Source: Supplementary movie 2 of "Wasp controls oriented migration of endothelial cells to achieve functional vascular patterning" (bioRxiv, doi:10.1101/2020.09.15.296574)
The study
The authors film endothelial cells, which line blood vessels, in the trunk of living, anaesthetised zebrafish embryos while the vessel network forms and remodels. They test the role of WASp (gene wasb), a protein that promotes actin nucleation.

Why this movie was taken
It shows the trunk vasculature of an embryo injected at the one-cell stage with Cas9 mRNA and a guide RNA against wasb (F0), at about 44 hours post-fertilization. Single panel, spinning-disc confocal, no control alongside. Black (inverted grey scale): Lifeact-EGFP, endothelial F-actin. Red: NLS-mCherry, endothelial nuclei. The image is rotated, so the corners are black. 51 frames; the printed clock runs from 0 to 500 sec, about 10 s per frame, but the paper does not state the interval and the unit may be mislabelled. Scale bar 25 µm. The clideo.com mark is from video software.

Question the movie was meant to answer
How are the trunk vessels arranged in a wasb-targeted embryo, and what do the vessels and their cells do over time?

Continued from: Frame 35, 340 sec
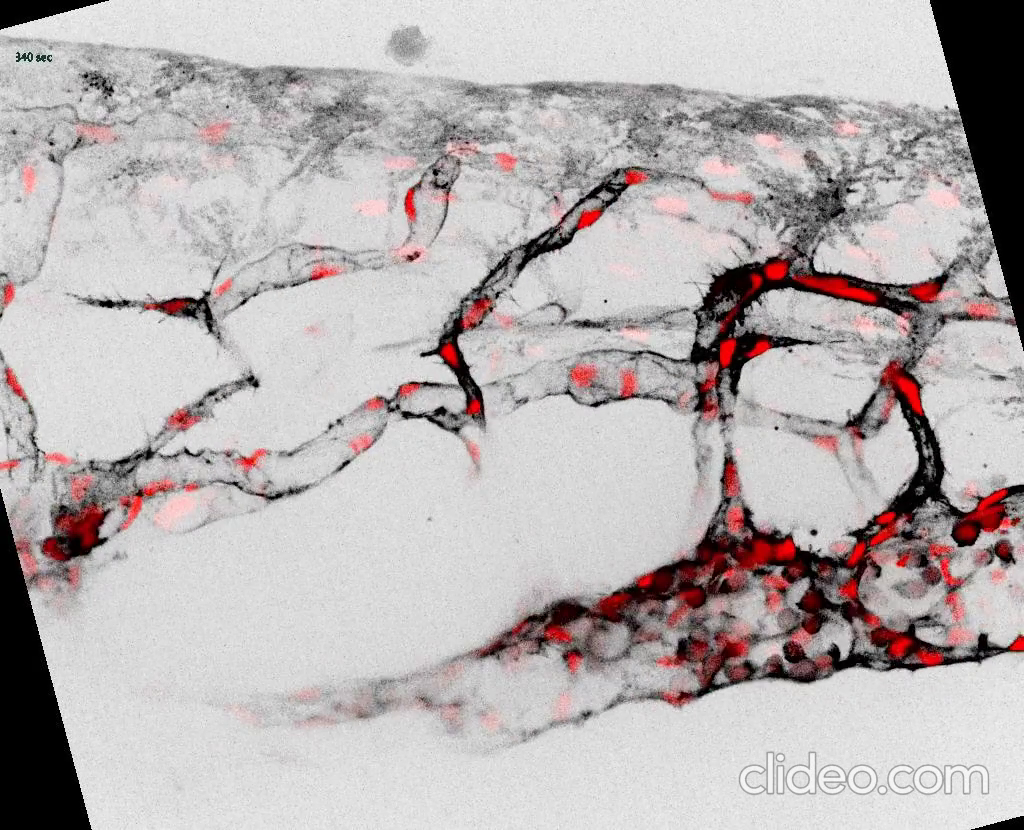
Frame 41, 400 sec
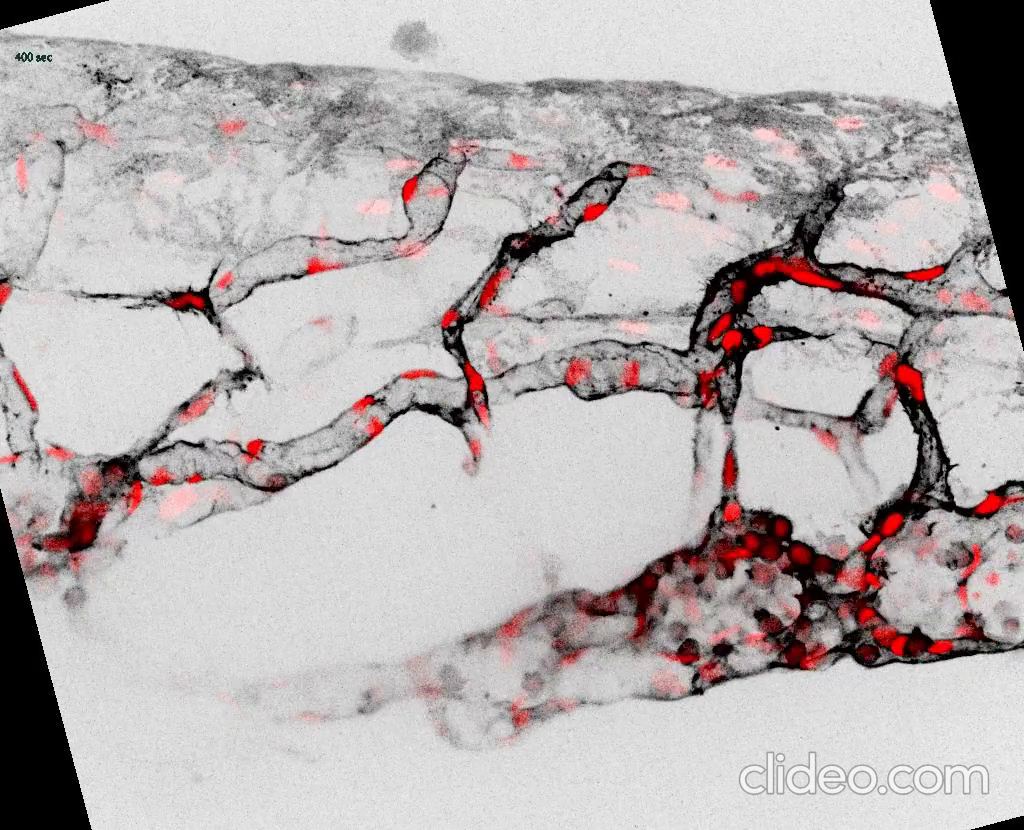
A cell at the upper bend of the bending column divides while the dorsal branch beside it reorganises. One nucleus loses its sharp outline as NLS-mCherry spreads through a rounded cell, then compact nuclei reappear along the vessel, probably supplying the growing branch.

The branch itself is not new: a pale process has run dorsally from this bend since the start. It now condenses into a dense, curved process and then broadens into a segment with paired walls and a paler core, as if its cells are firming it up and beginning a lumen. The diffuse fan around it may partly be overlying skin. A connection at its upper end and flow are not shown.

The wide mid-trunk tube recovers to about 12 µm beside its separated daughter nuclei, as expected once mitosis is over. At the forked vessel, the thin thread becomes denser again.

Beside the pale lower column, the link narrows to a thin neck above its nucleus but remains attached, so whether it will mature or be pruned is open. In the plexus, a pale compartment opens while rounded cells collect beneath the dorsal wall; the partition persists.

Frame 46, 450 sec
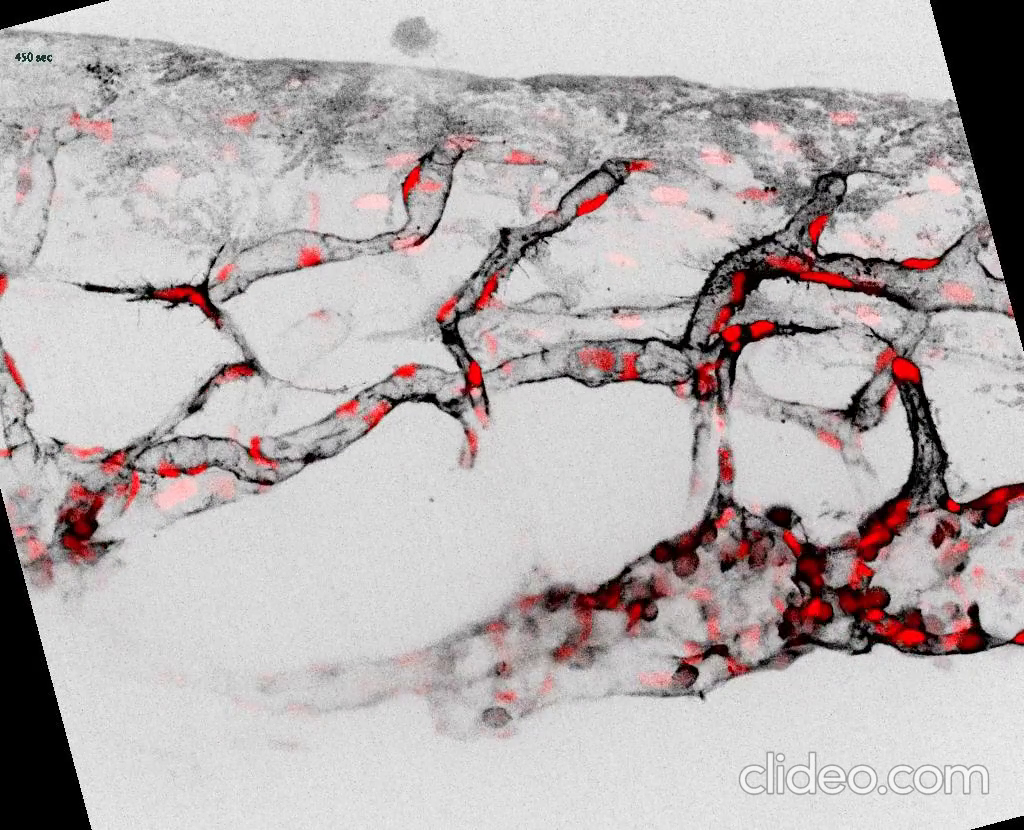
Endothelial cells now reinforce the thinned thread at the forked vessel. The lower limb's nucleus migrates up to its dorsal end while the forked vessel's nucleus stretches toward the same thread, which looks denser and continuous. The lower limb's base thins as its cell moves out. The connection is thus probably being repaired from both sides.

The dorsal branch gains a nucleus from the bend at its base, and its end resolves into a rounded, Lifeact-ringed tip with a fine process, consistent with a cell following the sprout and lumen extending behind it. The column's sideways process lengthens again and appears to reach the neighbouring vessel, though overlap in projection remains possible. The vessel nearer the tail shows a paler core between its walls, probably a widening lumen.

The narrow link beside the pale column still holds, with mCherry now in its neck, perhaps a nucleus or a passing cell. In the plexus, rounded cells reshuffle around the persisting partition.

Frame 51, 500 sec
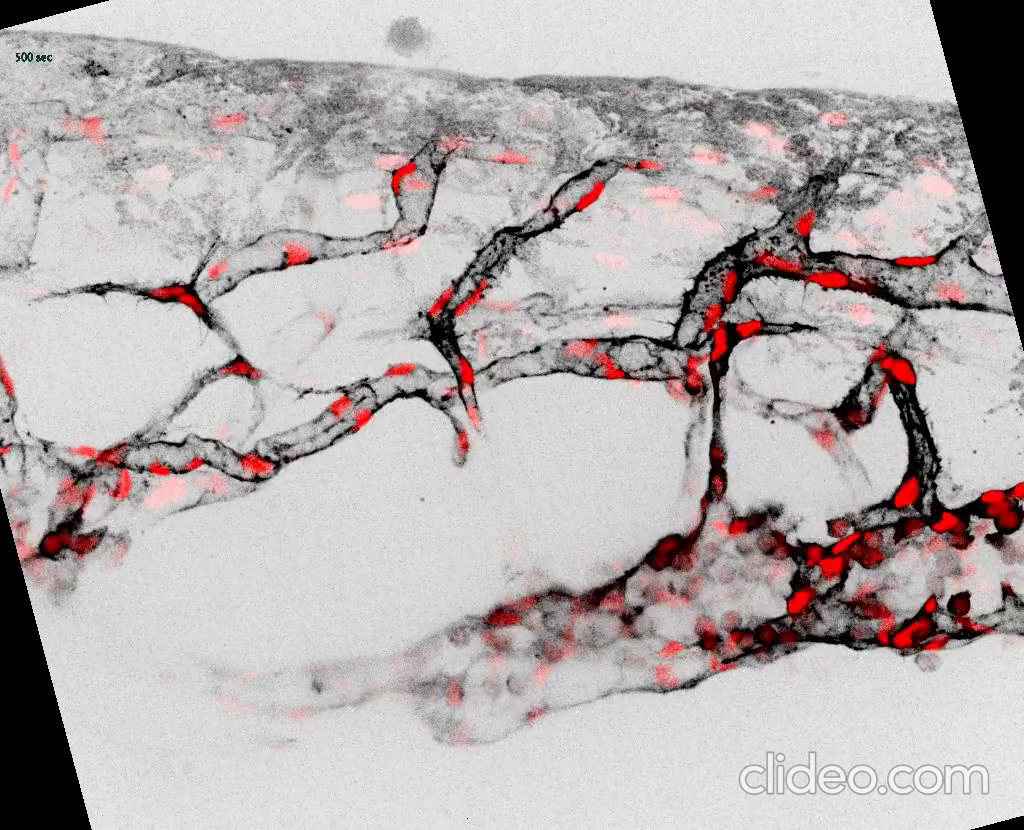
The narrow link beside the pale lower column is strengthening, as its cell probably divides in place. NLS-mCherry spreads through a swollen, Lifeact-rich cell body, then resolves into two compact masses along the link. The neck becomes a dense, continuous cord, making pruning less likely, though no lumen is visible.

The dorsal branch loses its rounded tip and spreads spiky processes into the dorsal tissue, as if its leading cell has resumed exploring; anastomosis is not shown. The forked vessel's leading process lengthens while the thread to its lower limb holds. By contrast, the column's sideways process falls short of its neighbour again, so the contact I suggested was not sustained. The vessel nearer the tail keeps its width, about 9 to 10 µm, while its core darkens and a nucleus sits at its base, so its lumen is not steadily widening.

The plexus partition persists but shifts. The wasb-targeted network ends irregular yet still dividing, sprouting and reconnecting; mosaicism and the missing control prevent assigning its layout to WASp loss.

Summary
Trunk vessels form as endothelial cells sprout with actin-rich filopodia, divide, join neighbours and open lumens, while other links are withdrawn. In this wasb-targeted embryo the network began irregular and kept rewiring. A cell of the central intersegmental vessel divided at 0–10; the vessel's ventral half then faded by 50–60 and did not return, through loss or because it left the imaged depth. Cells divided there and in the bending column at 60–90, and in the oblique cord at 100–130. That cord already met the dorsal vessel at the start; one daughter had reached the dorsal vessel by 200, and paired walls suggested a lengthening lumen by 340. Beside the pale lower column, a link to the plexus opened by 130, was rebuilt by 270 and still held at 500. At the forked vessel a thread thinned by 200, never visibly broke, and was denser again by 400–450. A division around 340 briefly narrowed the wide mid-trunk tube from about 14 to 8 µm. A dorsal branch, pale from the start, thickened at 400–500 without proven anastomosis. The plexus repeatedly opened and filled, while a partition rebuilt by 200 persisted. The printed seconds are probably minutes: the same study's control movie prints 10 min per frame, and mitoses span several frames.

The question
The movie answers the descriptive question largely, and the causal one not at all. The vessels are bent, forked and unevenly wide, with a wide lengthwise mid-trunk tube and an uneven dorsal vessel instead of a regular ladder (0, 60, 500). Their cells migrate, divide, extend filopodia and reconnect (60, 200, 340, 500), so none of these activities is abolished. Lumens are inferred from paired walls, and flow is not shown. The study's control movie, begun at 26 hours, shows a regular ladder but also a mid-trunk side sprout; it differs in stage and method, so it cannot serve as the control here. With F0 mosaicism and unknown genotypes, neither the irregular layout nor the faded vessel can be assigned to WASp loss. Projection and depth also leave some contacts uncertain, especially in the plexus.

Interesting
The central intersegmental vessel's lower half disappears while the wide mid-trunk tube beside it persists (0–60, 500). Its nuclei dim in place, so a shift in depth competes with pruning. If it is pruning, the tube may be a shunt that deprives it of flow, or the vessel may be losing its aortic link as normal veins do [PMC6737902]. Confidence is low for both the loss and its cause. Repeat with deeper stacks, and image labelled red blood cells in controls and stable mutants.

A tube narrows when a wall cell divides and then partly recovers (340–400). Elsewhere, mitosis collapses single-cell tubes but only narrows multicellular ones [PMC4610218], so division may threaten thin links more than wide ones. The narrow link's cell was dividing by 500, and the central vessel's cell divided just before its lower half faded. Confidence is high for the narrowing and low for any effect on connections. Track junctions with a VE-cadherin reporter and block mitosis locally.

Rounded, reporter-positive cells gather in the plexus, some in Lifeact-ringed pockets (60, 130, 200, 340, 500). They may be blood stem or progenitor cells, though detached or dying endothelium is possible. Confidence is low to moderate. Combine runx1 or cd41 reporters with a cell-death marker and photoconversion, and compare numbers with controls.

